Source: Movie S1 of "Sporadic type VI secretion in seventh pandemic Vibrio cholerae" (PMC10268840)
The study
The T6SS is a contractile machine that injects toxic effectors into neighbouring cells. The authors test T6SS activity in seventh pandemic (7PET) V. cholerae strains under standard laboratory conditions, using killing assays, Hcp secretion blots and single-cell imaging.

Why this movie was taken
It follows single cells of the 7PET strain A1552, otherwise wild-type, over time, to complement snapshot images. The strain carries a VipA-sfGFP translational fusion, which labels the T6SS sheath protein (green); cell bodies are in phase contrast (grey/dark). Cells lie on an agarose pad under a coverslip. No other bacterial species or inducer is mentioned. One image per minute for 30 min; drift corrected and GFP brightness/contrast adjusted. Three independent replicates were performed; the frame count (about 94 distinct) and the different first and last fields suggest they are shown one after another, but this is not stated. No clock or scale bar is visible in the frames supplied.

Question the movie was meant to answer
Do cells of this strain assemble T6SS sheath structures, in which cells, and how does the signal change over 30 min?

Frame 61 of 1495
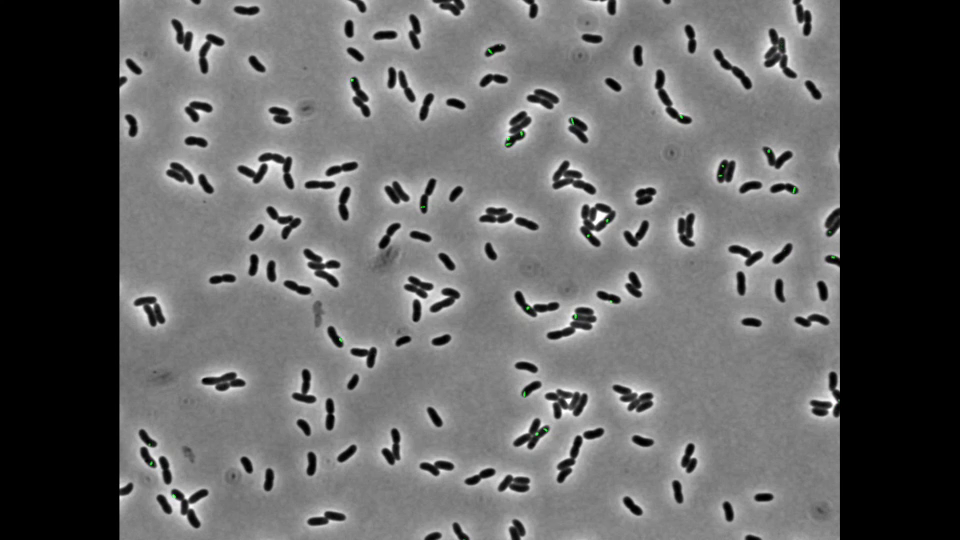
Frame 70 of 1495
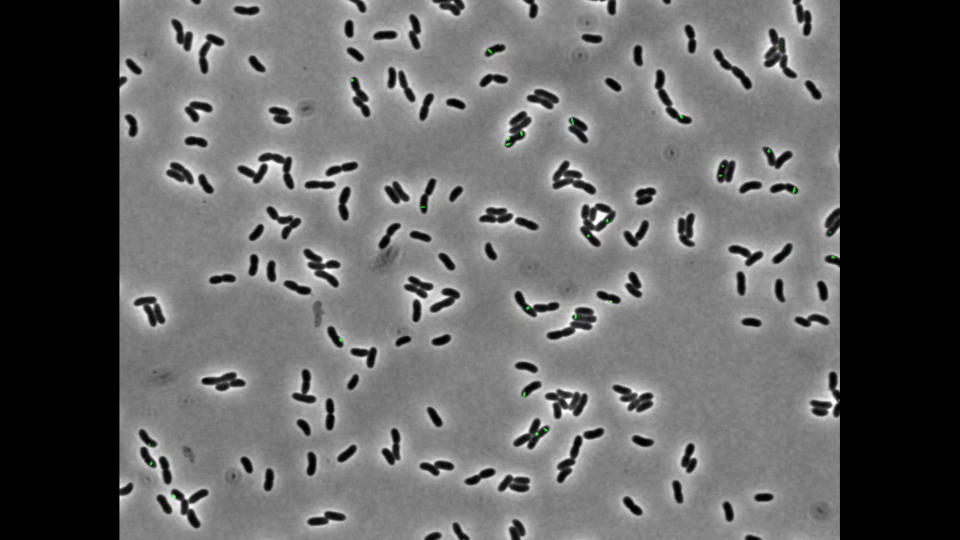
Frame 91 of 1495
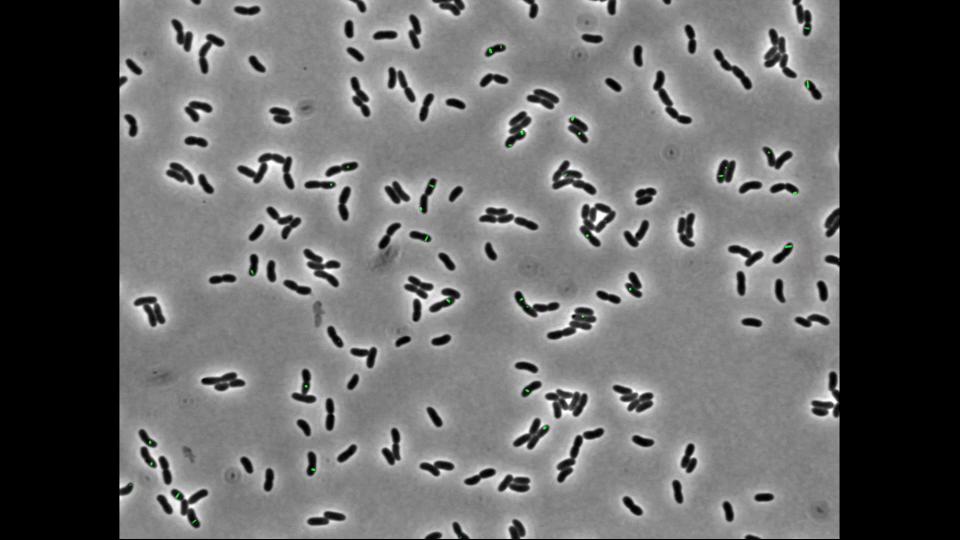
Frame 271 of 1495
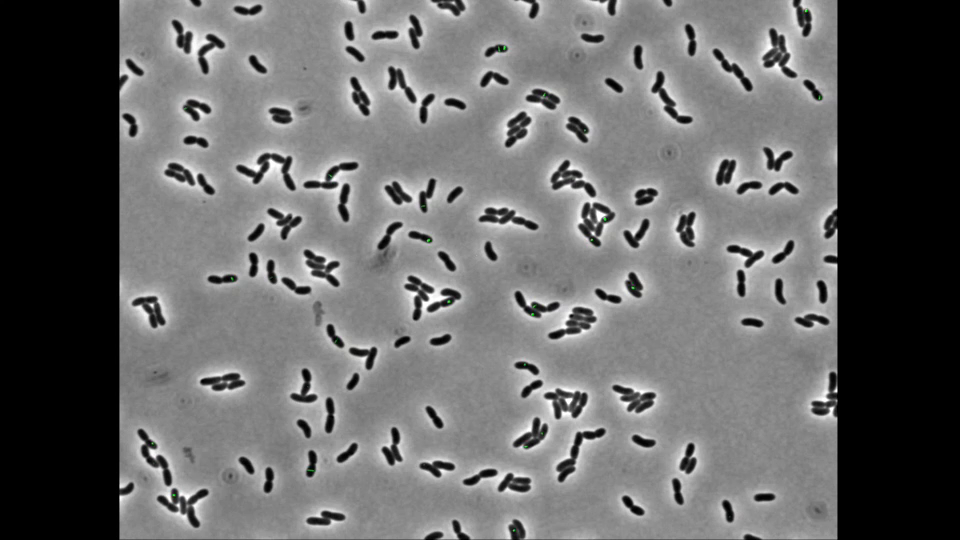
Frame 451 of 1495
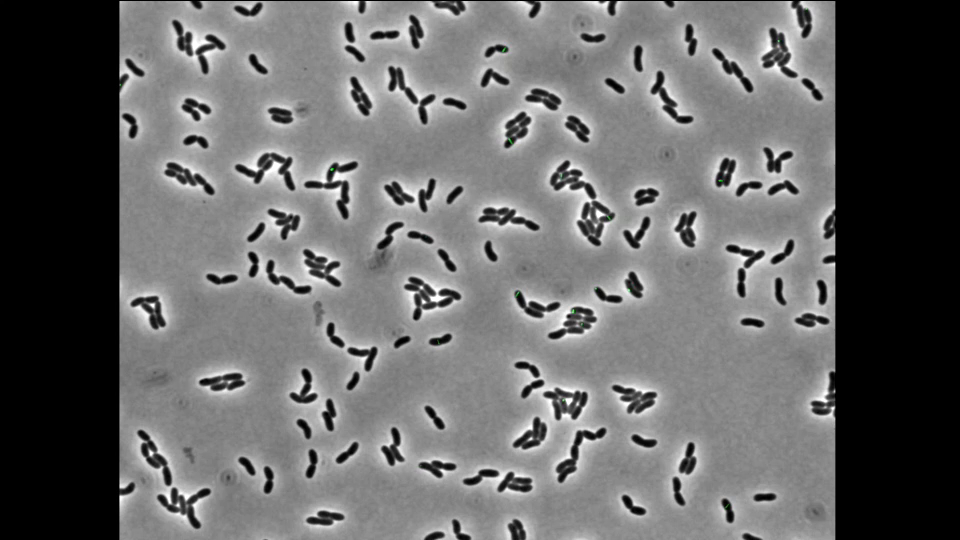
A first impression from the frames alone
Sheath number rises or stays high for the first minutes on the pad, then falls to half its peak or less. Seen: the counts in the notes go from about 25 to 40 to 16, from 20 to above 30 to 15 (with a rebound), and from 50-60 to about 15 followed by a plateau. Sharp bars still form late, and halving the brightness at the peak would hide only about a fifth of structures at most. Inference: placing cells under a coverslip may briefly stimulate assembly (pressure, surface contact, fresh medium, envelope stress), or oxygen or energy limitation may then suppress it. A single snapshot would therefore depend strongly on time after mounting. Bleaching, phototoxicity and the brightness adjustment remain confounders.

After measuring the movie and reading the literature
Cholera bacteria show fewer weapons after 30 minutes
In three half-hour recordings of cholera bacteria on a salt-buffer pad, fewer cells showed their contractile weapon late than early, steeply in one, by about half in another and only marginally in the third, and the movie cannot say whether starvation, light or dye fading is responsible.

The type VI secretion system is a spring-loaded injector; a cell using it shows a bright sheath. No cause could be tested here: there is no unexposed field, no nutrient pad and no raw intensity. What can be tested is whether the fall is real.

I counted foci at each minute in three replicates and assigned them to 319, 326 and 411 segmented cells. Adding up ever-active cells gives 33.9, 31.6 and 34.8%, matching the paper's 33 +/- 2.4%.

With fixed windows, late activity is 0.55, 0.74 and 0.30 of early activity; 69 cells fall and 31 rise in replicate 1, 46 and 36 in replicate 2, 112 and 15 in replicate 3. Replicate 2 is marginal (upper limit 0.99; p=0.06) and rebounds. 'Half its peak or less' holds in two of three and the early rise in two of three, weakly, while phase brightness was still settling.

Is it only fading dye? Foci dim by about 40%. A plain halving would lose only 8-16% of foci, supporting the first reader's estimate. But the display subtracts an unknown floor, and fade plus floor reproduces replicate 2 well. It fits replicate 1 poorly and replicate 3 not at all. In replicate 3 total green falls 17% per minute while focus brightness falls 2.7%, and the count ratio stays near 0.3 over thresholds 8-40. So a true loss of sheaths is clear in one replicate, probable in a second and unproven in the third.

The cause is inference. Cells lie on agarose in 0.5x PBS and grow little in area. In V. cholerae, blocking protein synthesis more than halves sheath number in 20 min, so run-down from starvation is my first choice, at 40%. Yet these cells still grow and divide somewhat, their sheaths dim unlike that precedent, and replicate 2 on the same kind of pad barely falls. Light damage is nearly as plausible. A pressure pulse through VxrAB is possible, because the pathway is needed and senses compression, but that reporter showed no load relation in the first minutes.

The paper's only panel from this movie merges all time points, and the passages, Figs 2-4 and supplement I examined plot no time course. The nearest paper, PMC6565705, already shows fast run-down of sheath number. What remains is modest: a 30-minute total from this movie should not be read as a steady rate, and snapshot percentages may depend on time after mounting.

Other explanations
1. Bleaching or display fading alone, number unchanged. About 15% as the full account of R1 and R3; for R2 it cannot be excluded. Against my reading: fade plus a subtracted floor fits R2 well (b=0.9, k=30: 244 foci, median 63, p90 102, against 230, 64, 106; KS 0.07), and integrated-signal rank slopes were below 1 in all three (0.56, 0.72, 0.97), which does not exclude fading. R1 is only poorly fitted with real dimming (b=0.9, k=60: 213, median 37, p90 62, against 200, 46, 88). R3 is not fitted: best b<=1 gives median 28 against 70, KS 0.67. A plain x0.5 fade leaves 210/249, 174/194, 318/345 foci against 109, 139, 93 seen. In R3's middle third, total green falls 17%/min and focus brightness 2.7%/min. Assumes linear display and uniform fading.
2. Phototoxicity (about 25%). For: exposure accumulates in every cell; R3's flat start then drop would suit a threshold. Against: nothing decisive; R2 responds weakly.
3. Mounting pulse, pressure or envelope stress through VxrAB (about 10% for the rise). For: VxrAB is required (Fig. 4a) and responds to compression between agarose and glass. Against: rise in 2 of 3 only; that reporter showed no load relation in the first minutes; phase brightness is also settling then.
4. Oxygen or energy limitation (about 10%, overlapping run-down). Nothing measured.
5. Chance wandering of few active cells (about 5% overall). Suits R2, not R1 or R3.

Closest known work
Nearest: PMC6565705 (opened). Same: V. cholerae sheath number falls within 20-45 min when protein synthesis is blocked, and in late growth phase. Differs: inhibitor or culture age, highly active cells, 1% LB pad, sheath signal not significantly lost. Left as new: a fall in wild-type 7PET cells on a buffer pad without an inhibitor, cause untested.
PMC7545191 (opened): VipA-sfGFP on 1% agarose-0.5x PBS, imaged immediately for up to 5 min with bleaching correction; no late phase.
PMC11881912 (opened): P. aeruginosa H1-T6SS rises within a minute of outer-membrane damage in PBS, then slowly falls; different species and trigger.
PMC10460444 (opened): compression raises VxrAB signalling in V. cholerae; passages seen measure reporters, not sheaths.
PMC11323562 (opened): P. aeruginosa rested 1 h on LB-agarose before imaging; no decline in passages seen.
PMC4858559 (opened by keyword): A1552 VipA-sfGFP under TfoX/TfoY; no time course in passages seen.

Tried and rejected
Peak-brightness rank matching (slopes 1.27, 1.23, 2.11) seemed to exclude fading in all three; the same test on integrated signal (0.56, 0.72, 0.97) did not, so it was replaced by pixel simulation, decisive for R3 only.
Peak-based windows were replaced by fixed windows; R2's fall shrank to 0.74 with an upper limit of 0.99.
Saturation: at most one pixel >=250 in each sampled frame.
Defocus and drift: not the cause.
Sheath shortening: median length falls 6.6->5.8, 6.9->6.1, 7.0->6.2 px but depends on brightness threshold; not used.

